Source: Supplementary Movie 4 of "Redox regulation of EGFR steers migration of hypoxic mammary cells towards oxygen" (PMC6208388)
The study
The authors plate human epithelial cells as a small drop (cluster) in a culture well and lay a glass coverslip over it a day later. This confines the cells in a thin layer of medium, where their own respiration is meant to use up oxygen. They test whether and how cells respond to the resulting oxygen conditions, mainly in MCF10A mammary cells.

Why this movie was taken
It repeats the confinement assay in other cell lines. Four labelled panels: 293T (human embryonic kidney) top left, MCF12A (mammary) top right, Hs578T bottom left, HMECt (hTERT-immortalised mammary) bottom right. Transmitted-light, greyscale, no fluorescent marker visible. In each panel the edge of the cell cluster is at the left at the start, with open dish to the right. The text implies all four are confined; the panels do not say so, and no unconfined control is shown. Printed clocks run from day 0, 0:00 to about day 2 (33 frames, roughly 1.5 h apart if evenly spaced). Black scale bars carry no printed value.

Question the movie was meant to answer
How do cells at and near the cluster edge behave over two days in each line, and do the four lines behave alike?

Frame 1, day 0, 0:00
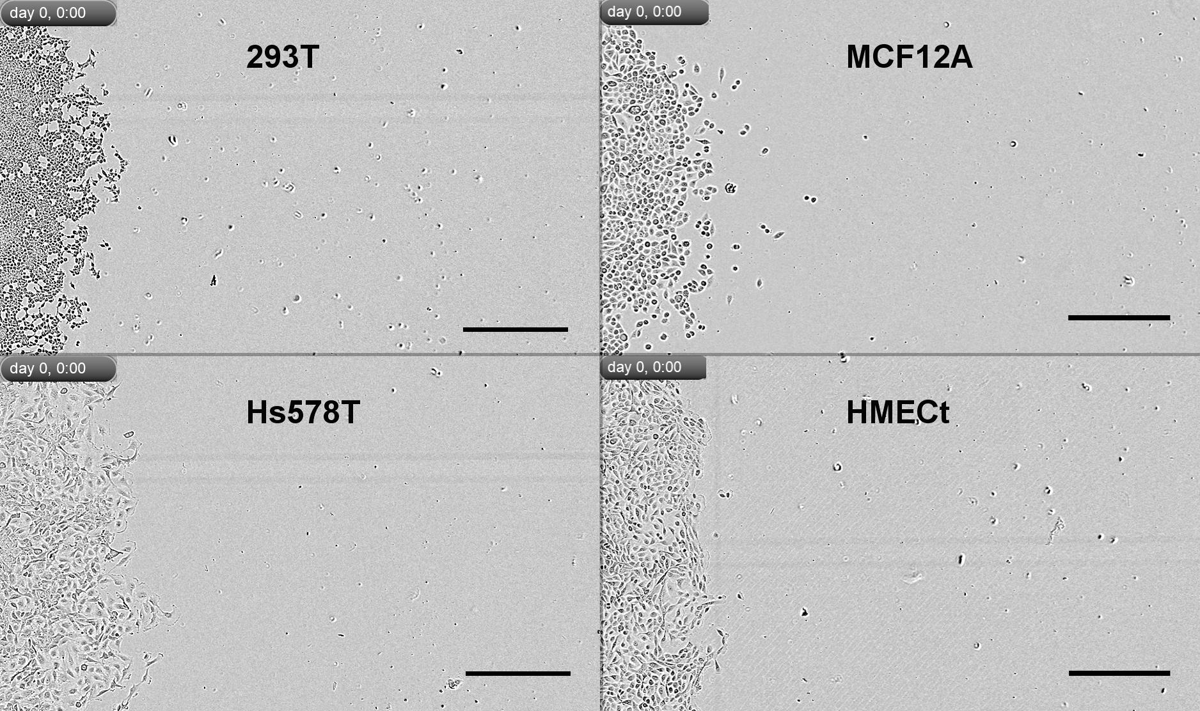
Each panel holds an epithelial-derived population whose mitochondria consume oxygen from the thin layer of medium. Under a coverslip, fresh oxygen should arrive only sideways from the glass rim, so a dense cluster should deplete its own supply faster than diffusion refills it, leaving more oxygen over the empty dish. The experiment asks whether cells respond to that self-made gradient, for instance by moving outward, although nothing here reports oxygen itself. Crowding, growth, and nutrients or secreted factors could also drive spreading.

At the start, all four populations are still clusters facing almost bare substrate, and their adhesion already differs. The 293T cells are small and tightly packed, thinning at the margin into short chains around cell-free gaps, which suggests neighbours hold to each other more than they spread. MCF12A cells are rounded to cobblestone-like, and a few singles and pairs already lie ahead of the edge, so scattered cells there cannot later be counted as new escapees. Hs578T, a breast carcinoma line, is flat and elongated with protrusions into free space, fitting its known mesenchymal character. HMECt cells are spindle-shaped to polygonal behind a fairly compact edge. One frame cannot show who is migrating; these edges are the baseline.

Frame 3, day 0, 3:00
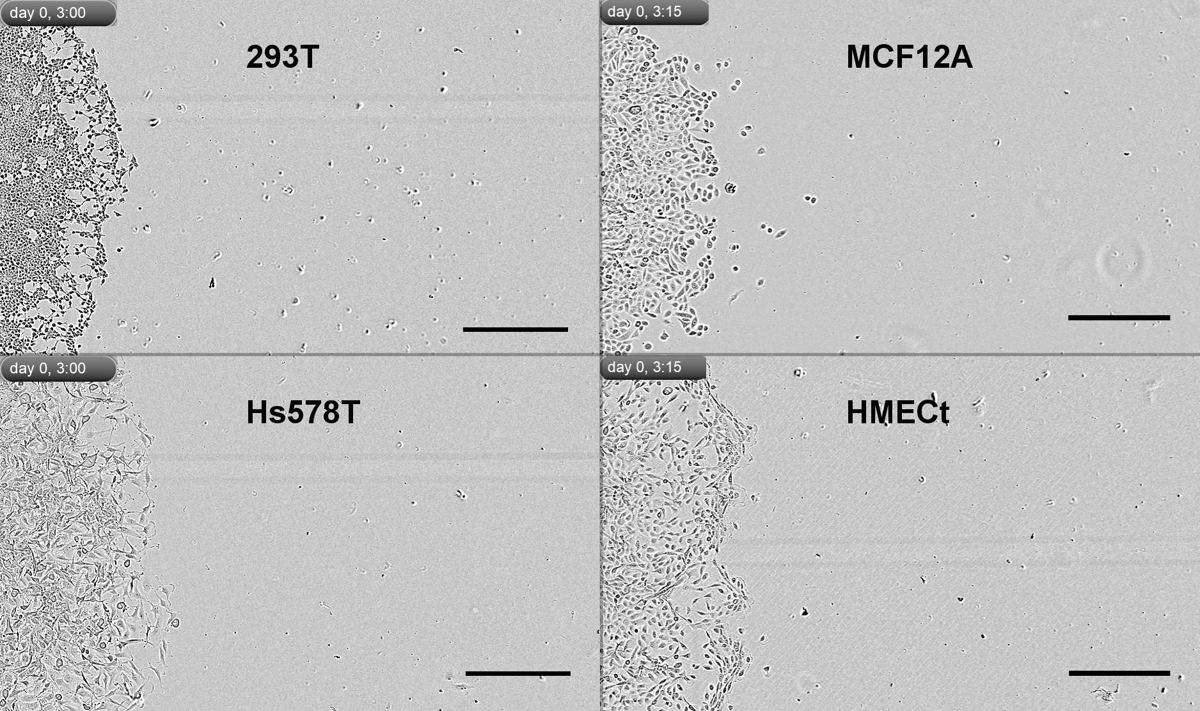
Cells at the margins are beginning to move outward, and in 293T and HMECt the outermost cells are leaving faster than those behind. The 293T chains have been drawn into cords joining the dense mass to an almost continuous front row, with wider cell-free gaps between, although the row itself has gained only about 0.1 scale bar. HMECt cells have gathered into a curved band of aligned, elongated cells, 0.2 to 0.45 scale bar ahead of the starting edge, while the population behind has thinned. Three hours is too short for growth to do this, and simple crowding pressure should not leave sparse zones behind a front, so active crawling with retained cell-cell contacts is the likelier cause.

Hs578T advances modestly, by 0.15 to 0.2, as loosely connected, elongated cells, with gaps opening near its edge. MCF12A lags: many cells have lengthened and flattened, but the edge has barely moved and most singles ahead of it stay put. Oxygen, secreted factors or simple access to free space could each guide this early movement.

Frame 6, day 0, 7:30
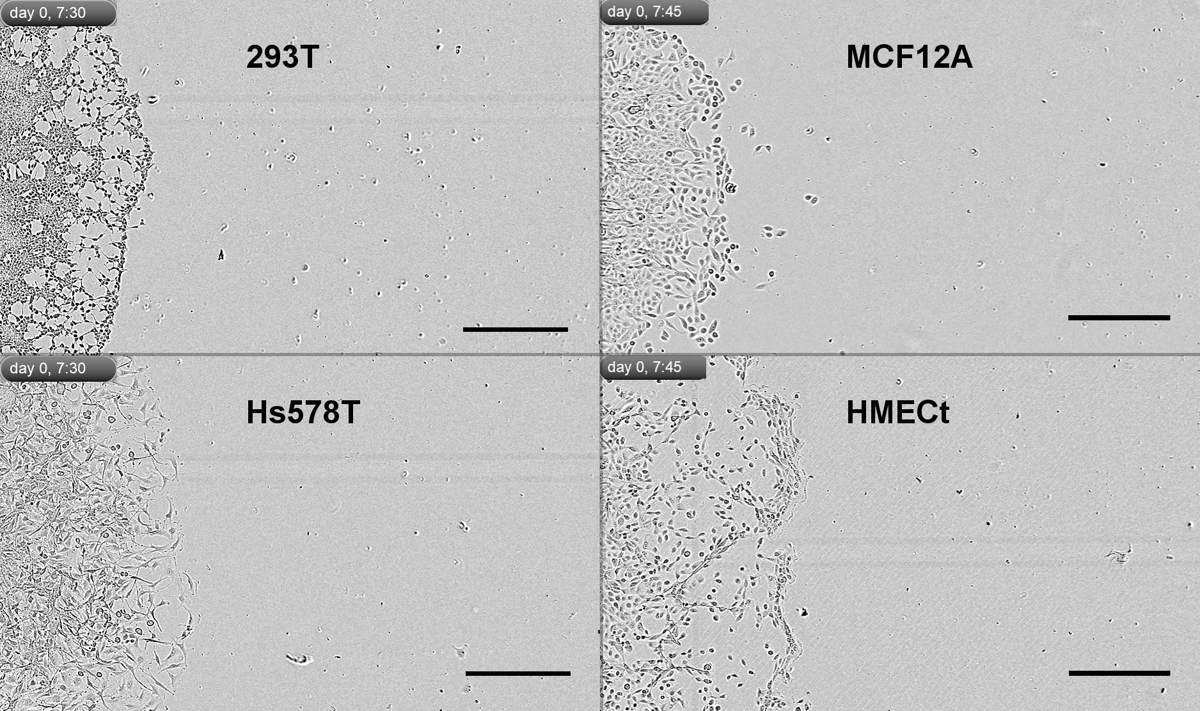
The HMECt front now travels as a coherent group. Its dense, aligned band has gone about half a scale bar further, while the cells left behind are sparser and many have become rounder. Random spreading would blur such a band, so its cells probably share a directional cue and hold together. A gradient they make themselves, of oxygen or another consumed factor, would fit. The rounding behind suggests weaker spreading, perhaps from low oxygen, though the frames cannot show the cause. A cord of aligned cells trails back from a notch in the front, so contacts or tension probably link it to the rear.

The 293T front is slower, about a quarter of a scale bar, but its outer cells have closed into a smoother row. Gaps now open deeper in the mass, so rearrangement is spreading inward. Hs578T advances similarly without forming a band. MCF12A still barely advances, although its inner cells are longer and increasingly aligned toward the edge, which may precede collective movement.

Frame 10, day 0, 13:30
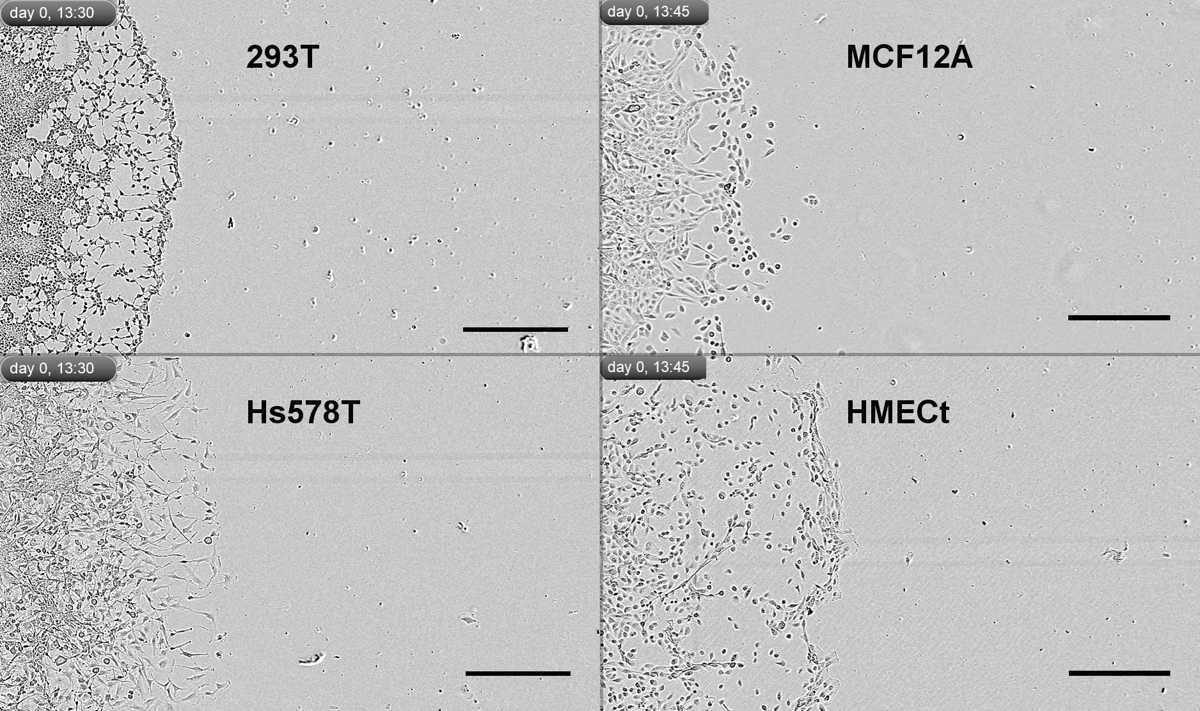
All four lines now advance, but at the front each holds together differently. Most of the HMECt front moves another 0.35 to 0.5 scale bar in six hours, slower than before, as its first notch catches up and the band becomes nearly continuous but thinner; one flank gains only about 0.2. Cells that catch up to a shared front fit a common cue, while the slowing may mean a weaker cue or loss of cells to the rear. The trailing cord stays in place and loses its connection to the front, so my suggestion that it linked front to rear is weakened: the band advances without it.

The 293T front keeps a steady pace, about 0.3 scale bar, and the zone behind widens as chains break into stretched, outward-pointing cells. Hs578T covers a similar distance with long, outward-aligned cells, directional but loosely connected. MCF12A finally loosens: compact, rounded edge cells move outward, leaving gaps before the elongated cells behind, and reach some of the original singles. The farthest original pair does not migrate but becomes a tight group of about four, almost certainly by division, so cells out there can proliferate while staying put. Oxygen remains an untested candidate cue.

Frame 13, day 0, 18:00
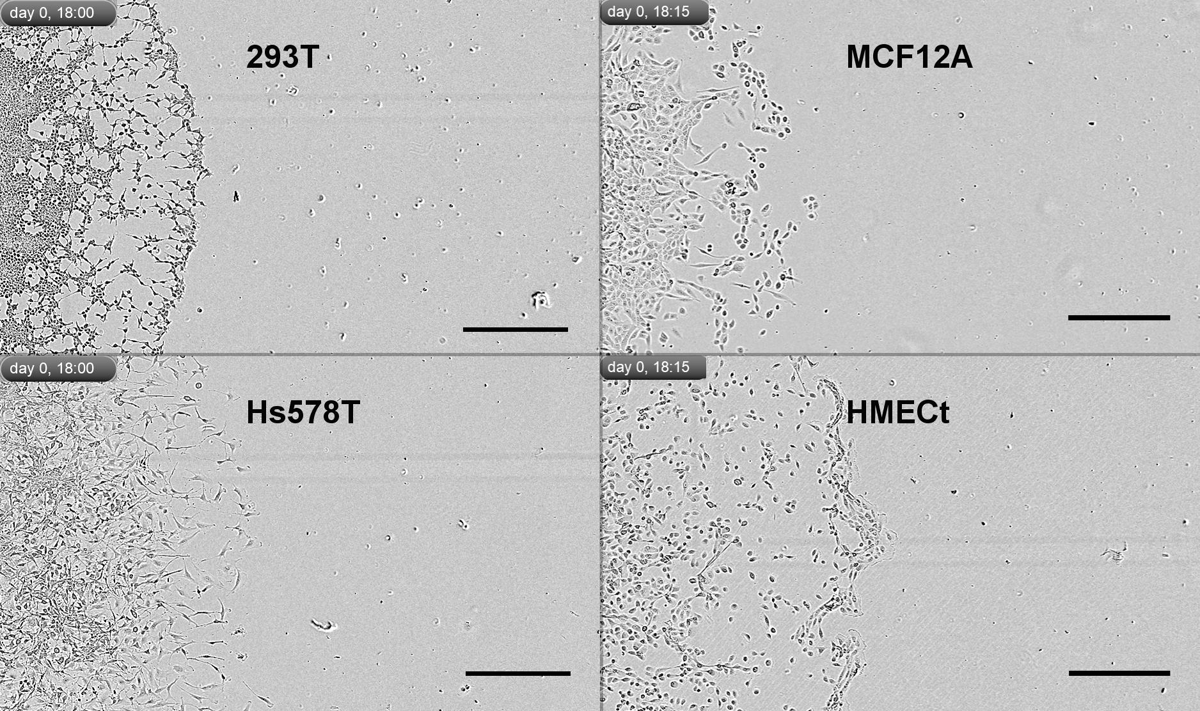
All four populations keep moving outward, and MCF12A hardly lags: its leading edge gains about 0.2 scale bar in 4.5 hours, against 0.2 to 0.3 in 293T and Hs578T. Compact MCF12A edge cells now form a loose, broken band, with a sparse zone between them and the denser population. The former pair ahead of them, now about five cells, still stays in place as this band approaches and one compact cell reaches its side. It has multiplied on the spot, so it is alive and growing, with open substrate around it, yet not migrating. That suggests free space alone does not drive migration; a cue produced near the crowd would fit, though its cells may simply hold to each other or be poorly motile.

The HMECt front holds roughly its earlier pace but advances unevenly. Its leading point gains about 0.4 scale bar, other stretches less, and cells bunch there into a thicker wedge, so the band is not simply thinning away. In 293T, the front row outpaces the nearly fixed dense mass, widening the zone of outward-stretched cells between them. Hs578T cells remain dispersed, showing that a tight band is not required for outward movement.

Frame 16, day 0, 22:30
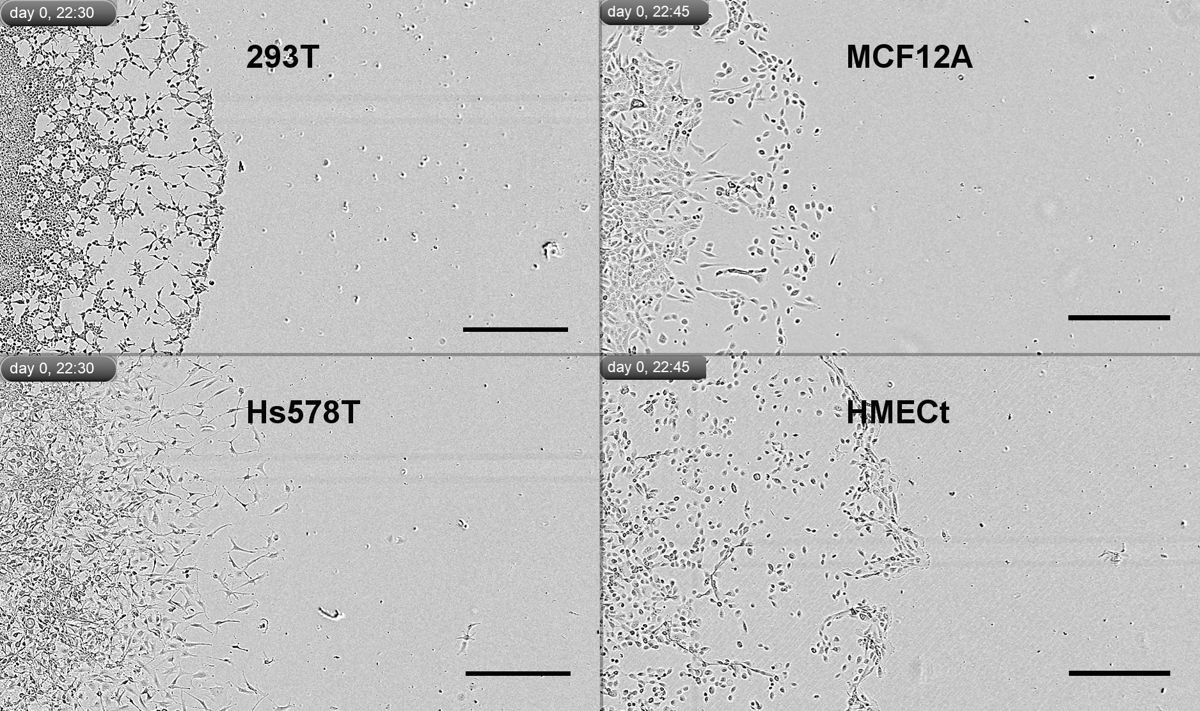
Outward movement has not run down after almost a day. 293T gains about 0.2 scale bar, close to its earlier pace, while Hs578T's outermost cells and the HMECt leading point gain roughly 0.3 and 0.4. Steady advance fits a gradient that travels with the consuming cells, although persistent crawling into free space could also contribute.

Cohesion within the HMECt front is weakening. The wedge sharpens into a point, while a gap opens beside it and the neighbouring segment curls into a hook as it advances. Faster cells have probably outrun their contacts, yet both segments keep moving outward, so an unbroken band is not needed. Near the point, one cell detaches from the front and crawls ahead alone. Rear HMECt cells gather into longer or branched cords, so they remain motile and adhesive despite their rounding.

MCF12A's loose band spreads out and reaches the small group ahead. That group, which had only divided in place, now loosens, and its cells separate and shift slightly outward. Poor motility therefore cannot be the whole reason it stayed still. Its release as the crowd arrives fits a cue carried by the crowd, but compact cells were already beside it, so contact explains it equally well.

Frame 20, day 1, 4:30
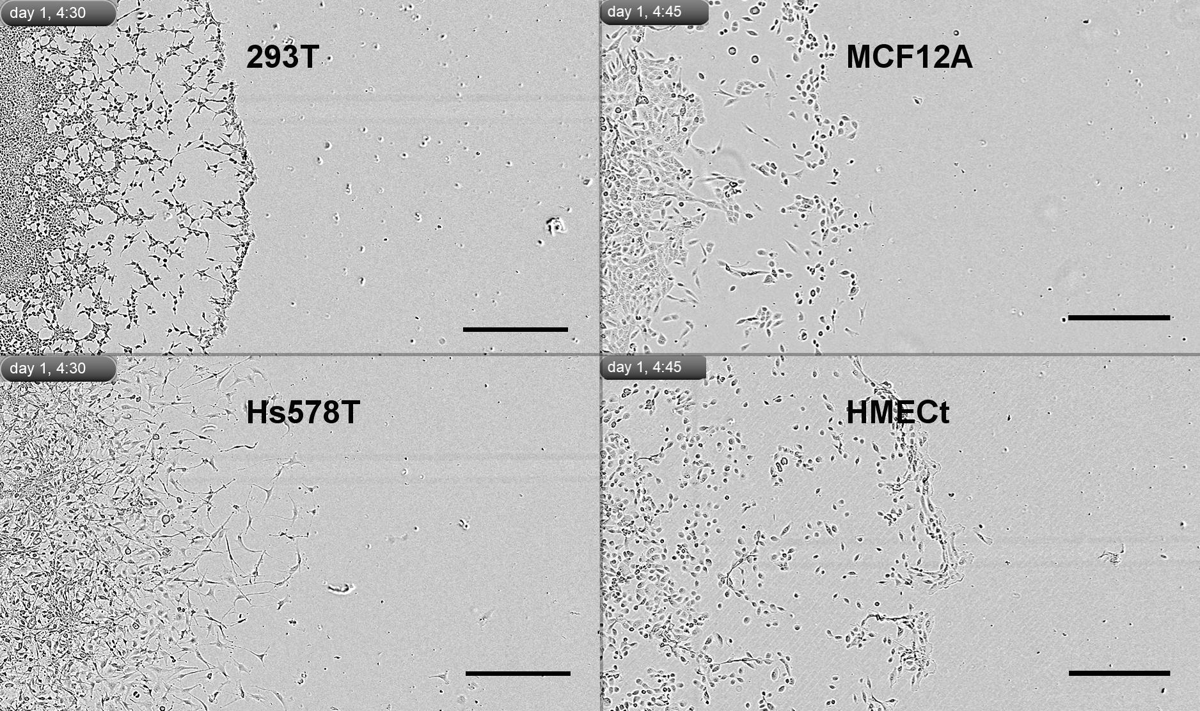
Outward migration continues in all four lines, with cohesive fronts and scattered cells both advancing. The 293T front gains about 0.3 scale bar in six hours, its earlier pace. One flank of the row parts at about day 1, 3:00 and is joined again by 4:30, so neighbours can lose and remake contact without falling out of the front. The stretched cells behind lag, so the sparse zone widens.

The HMECt leading point gains about 0.4 scale bar, more slowly than before, which could mean a shallower gradient or fewer cells sharing the front. Its wedge is drawn out into a narrow strand, but the hooked segment keeps pace across the gap. Breaking the band therefore did not stop either part, as expected if each responds to a shared cue.

MCF12A also gains nearly 0.4, as a loose band containing the former outlying group, now indistinguishable from its neighbours. One cell leaves its edge and crawls about a full scale bar outward alone, more than twice as fast as the band, so single cells can take this path without contact. Hs578T's outermost cells gain only about 0.2 to 0.3, still dispersed. Oxygen remains untested.

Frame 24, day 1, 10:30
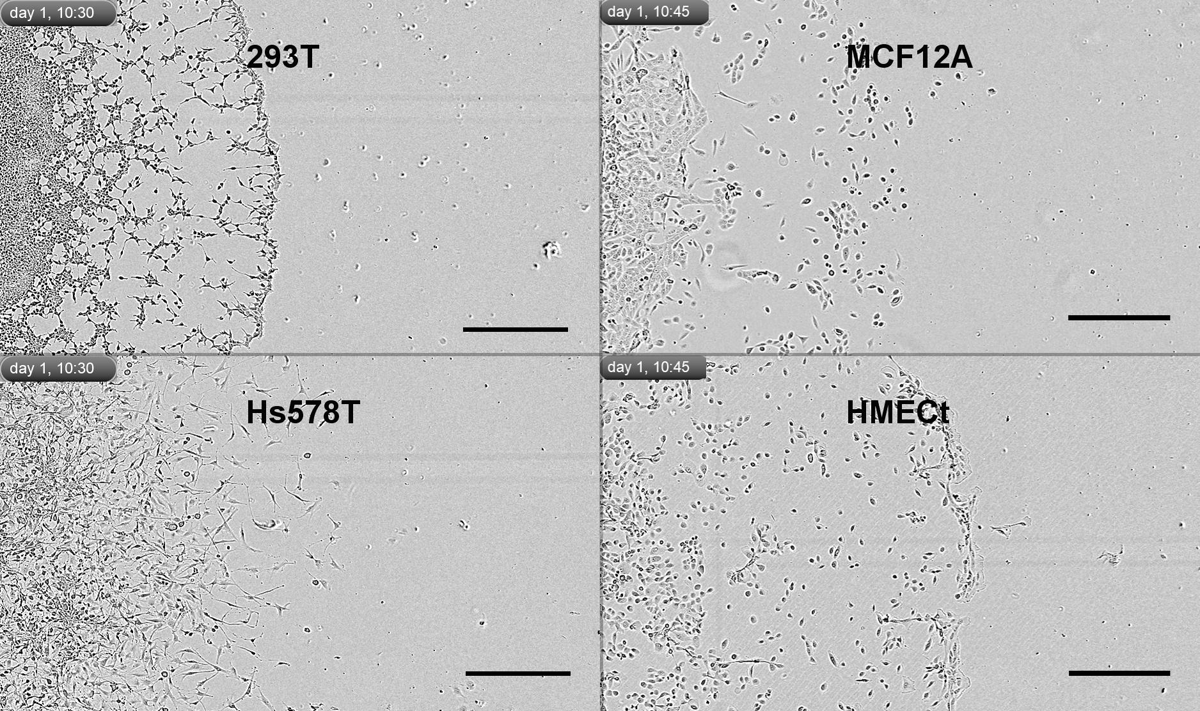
Lagging parts of the 293T and HMECt fronts are catching up with their leaders, as expected if position relative to a shared, moving cue sets speed. The HMECt leading point gains less than 0.2 scale bar in six hours, while the hooked segment gains about 0.3 and the band's trailing flank about 0.4. The two pieces now nearly line up across a remaining gap, so tension through cell contacts is unlikely to be the whole explanation. The 293T flanks also outpace its middle, which gains just over 0.2, smoothing its pointed bulges; there, tension along the continuous row could contribute. Behind it, stretched cells point outward, many attached to the row.

MCF12A's loose band gains about 0.45, leaving the dense population almost fixed. The lone cell far ahead gains another 0.7 scale bar, and a few more singles now leave the band behind it, so contact is not needed for advance. Dispersed Hs578T cells gain roughly 0.2, no faster than before.

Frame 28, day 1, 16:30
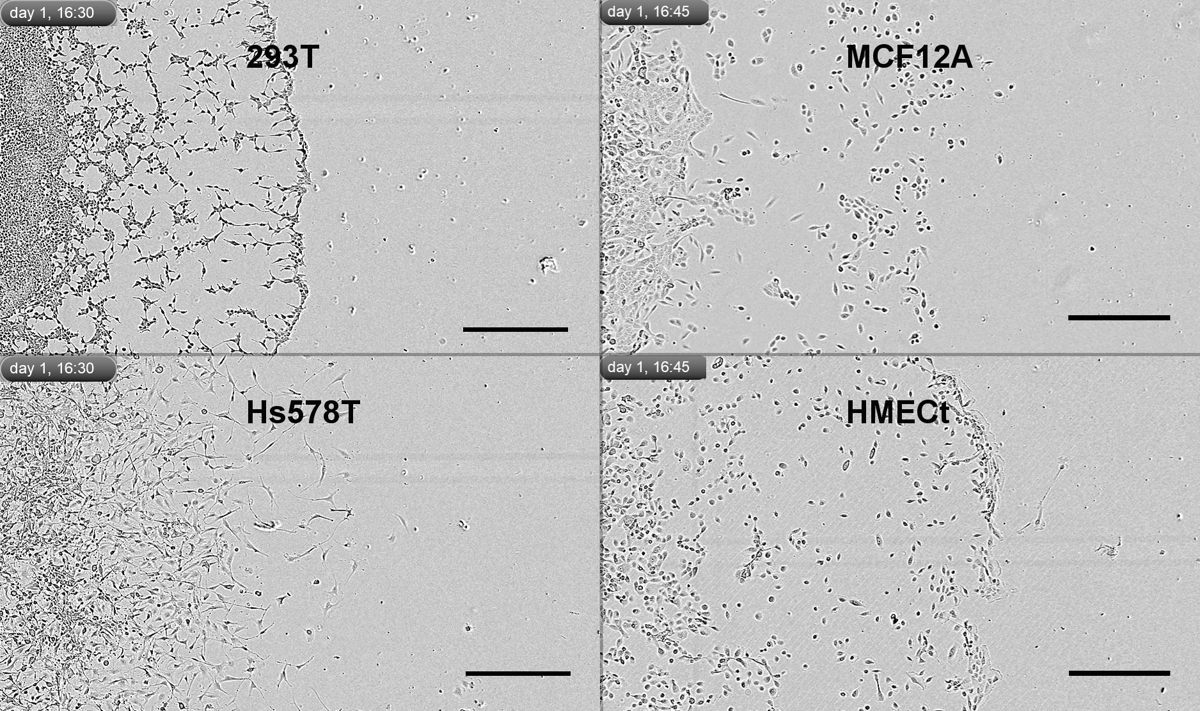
Outward migration persists in all four lines, and the 293T front now moves as one. Its middle and flanks each gain about 0.25 to 0.3 scale bar, so the earlier catching-up has given way to even advance, as expected if cells along the row meet a similar cue, though tension could also even it out. Stretched cells behind form more outward-running strands, some joined to the row. The solid 293T mass keeps closing the gaps at its border and creeps outward by about 0.1, probably through proliferation, cell repacking or both.

In HMECt, the hooked segment gains about 0.3 and the former leader slightly less, leaving them nearly aligned across a persisting gap. The hook loses its trailing strand without stalling. Two cells ahead, joined by a thin thread, also move outward, so membership in the band is not required.

MCF12A's loose band gains about 0.4 while the flat cells at the dense edge stay put. Its lone leader gains less than 0.1 outward and turns to run along the edge instead, as the band closes on it. Losing outward direction there fits a cue that is strong only near the crowd, though one cell may simply have turned. Hs578T gains 0.15 to 0.2, still dispersed.

